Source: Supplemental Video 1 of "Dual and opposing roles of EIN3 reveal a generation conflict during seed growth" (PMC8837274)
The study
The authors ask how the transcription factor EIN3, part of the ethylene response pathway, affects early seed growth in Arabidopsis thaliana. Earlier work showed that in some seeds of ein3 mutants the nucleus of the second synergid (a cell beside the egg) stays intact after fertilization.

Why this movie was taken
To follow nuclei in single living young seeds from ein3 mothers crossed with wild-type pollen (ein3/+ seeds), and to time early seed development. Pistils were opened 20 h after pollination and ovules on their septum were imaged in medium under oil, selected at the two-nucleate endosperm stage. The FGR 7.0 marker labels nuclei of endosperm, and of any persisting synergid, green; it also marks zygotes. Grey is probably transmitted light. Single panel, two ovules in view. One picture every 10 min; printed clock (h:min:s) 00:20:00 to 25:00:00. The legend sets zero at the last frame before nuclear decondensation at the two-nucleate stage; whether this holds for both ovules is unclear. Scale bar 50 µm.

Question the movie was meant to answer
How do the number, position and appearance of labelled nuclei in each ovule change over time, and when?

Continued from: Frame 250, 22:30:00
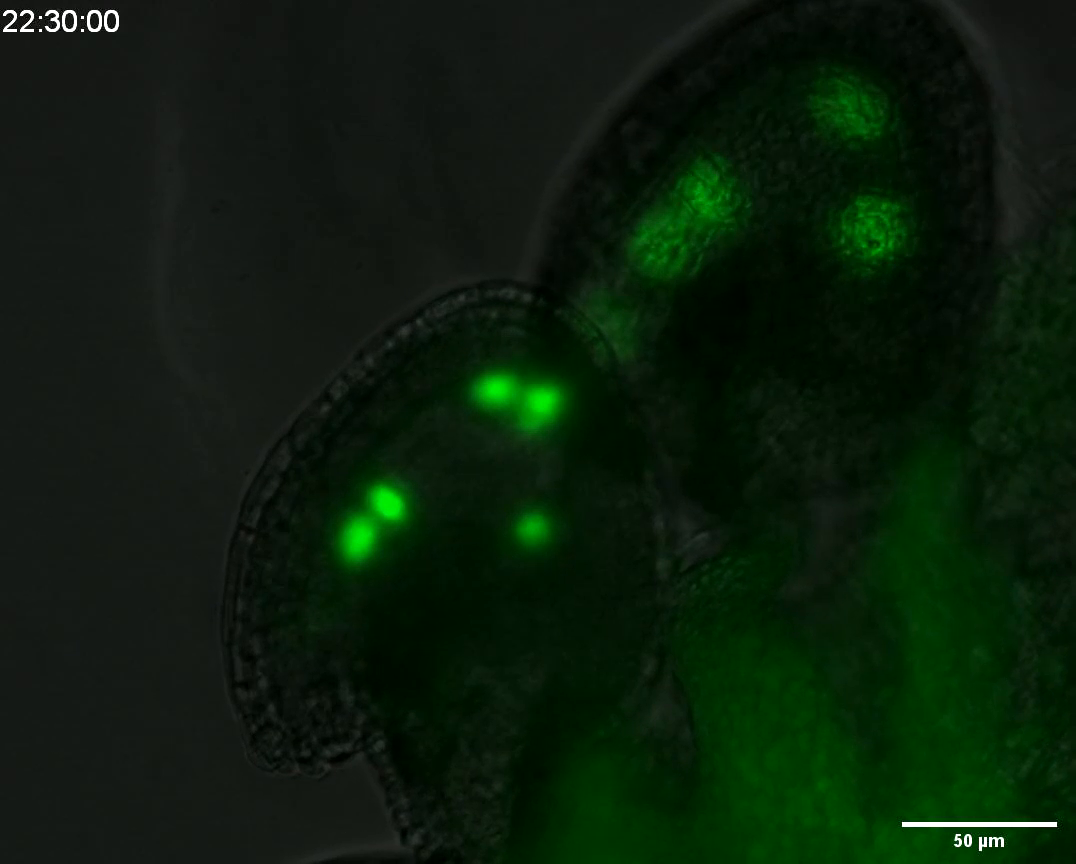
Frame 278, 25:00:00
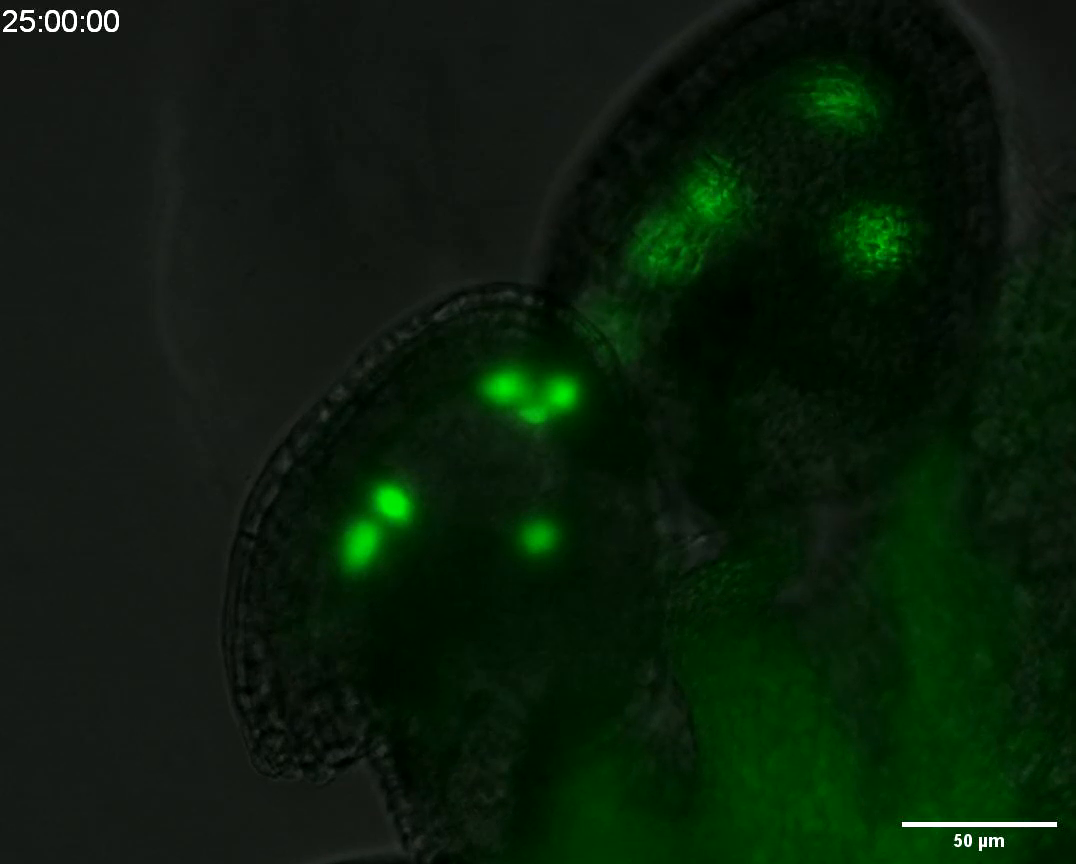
Both endosperms end the movie as interphase syncytia, and neither starts another mitosis, since the marker stays in their nuclei throughout. The lower seed now shows six nuclei directly. The dim lobe under the elongated chalazal body gradually parts from it and becomes a separate, smaller-looking nucleus between two brighter neighbours. As it does, those neighbours spread from about 15 to 18 µm apart. Since the marker never disperses, this is probably overlapping nuclei being repositioned, not a new division. Eight remains expected but unproven. The two micropylar bodies together hold about 44% of the nuclear marker, closer to the half expected if each hides a second nucleus than to the third expected from two of six, although depth also affects brightness.

The upper seed keeps four nuclei. Its chalazal-side sisters move from about 39 to 46 µm apart, and the outer one stays dim and oval along the sac margin, perhaps pressed there by the vacuole or partly out of focus. The micropylar lobes stay about 22 µm apart and still touch.

The faint micropylar patch in the upper seed never becomes a discrete nucleus, so the movie gives no clear evidence of a persisting or dividing synergid nucleus in either seed.

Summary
Each seed's endosperm is a syncytium: its nuclei divide nearly together in shared cytoplasm, then spread through an undivided sac around a darker, probably vacuolar centre. FGR 7.0 reports this cycle, filling the cytoplasm when nuclear envelopes presumably open and regathering as they re-form.

The lower seed began with two nuclei. Both lost their marker between 01:00 and 01:10, and paired or elongated bodies emerged around 02:20, making an inferred four nuclei. A long interphase followed, in which the two groups moved from about 32 to 51 µm apart by 11:40. A second mitosis dispersed the marker by 16:00. Foci returned from about 18:00, chalazal ones first; five bodies were visible at 19:20 and six nuclei at 25:00. Eight are expected, and the share of marker in the two micropylar bodies suggests that each may hide a second nucleus.

The upper seed kept two nuclei until its chalazal nucleus began losing marker at 11:50 and its micropylar one followed by 12:10. The signal regathered by 14:20, the chalazal sisters resolved by 15:50 and the micropylar pair by 22:30, giving four. Its chalazal sisters then kept separating. Both seeds ended in interphase.

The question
The movie answers this partly. It times endosperm divisions well: the lower seed goes from two nuclei (00:20) through an inferred four (06:20, 14:50) to at least six (25:00), while the upper seed goes from two (06:20) to four (25:00). Nuclei spread along the sac and their marker disperses at each mitosis. Exact counts are limited by overlap and focus. Neither seed shows a discrete persisting or dividing synergid nucleus. In the companion movie, by contrast, a seed shows a third discrete micropylar body from the first frame, which loses its marker in step with the endosperm nuclei at both mitoses, so the assay can reveal such a body; it is probably a synergid nucleus. The upper seed's faint micropylar patch here could be zygote, synergid or cytoplasmic signal. With two seeds, no wild-type control and a clock zero that matches the last intact frame of neither seed, the movie cannot show whether maternal *ein3* alters timing.

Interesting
1. Neighbouring seeds on one septum enter the same two-to-four division 11 h apart. Each sac may keep its own cell-cycle clock, or fertilization time or culture stress may differ. In the companion movie too, a partly visible neighbour keeps its labelled nucleus intact throughout while the main seed divides twice. The offset is clear; its cause is not. Time many seeds per pistil from observed fertilization, in mutant and wild type.

2. The lower seed's divisions begin nearly 15 h apart, and those of the companion seed nearly 14 h apart. The marker stays dispersed for about an hour in the lower seed's first mitosis but nearly two hours in its second and in the upper seed's. Wild-type seeds in planta typically reach four endosperm nuclei by 12 h and eight by 24 h after pollination (PMC6258693), so these seeds probably run late or slowly, perhaps from culture, light or genotype. I am confident in the timing, not the cause. Compare histone and microtubule markers under varied illumination, and fixed seeds grown in planta.

3. Mitotic entry can start at the chalazal end. The upper seed's chalazal nucleus leads by 10 to 20 min, and the companion seed's second division shows a similar lead, yet the first recorded division of both the lower and the companion seed looks simultaneous at one picture per 10 min. A mitotic trigger might spread from the chalaza, with a lag that grows as nuclei move apart. I am moderately sure of the order and unsure of the cause. Image every minute with cyclin and nuclear-envelope markers, and test whether the lag scales with spacing.

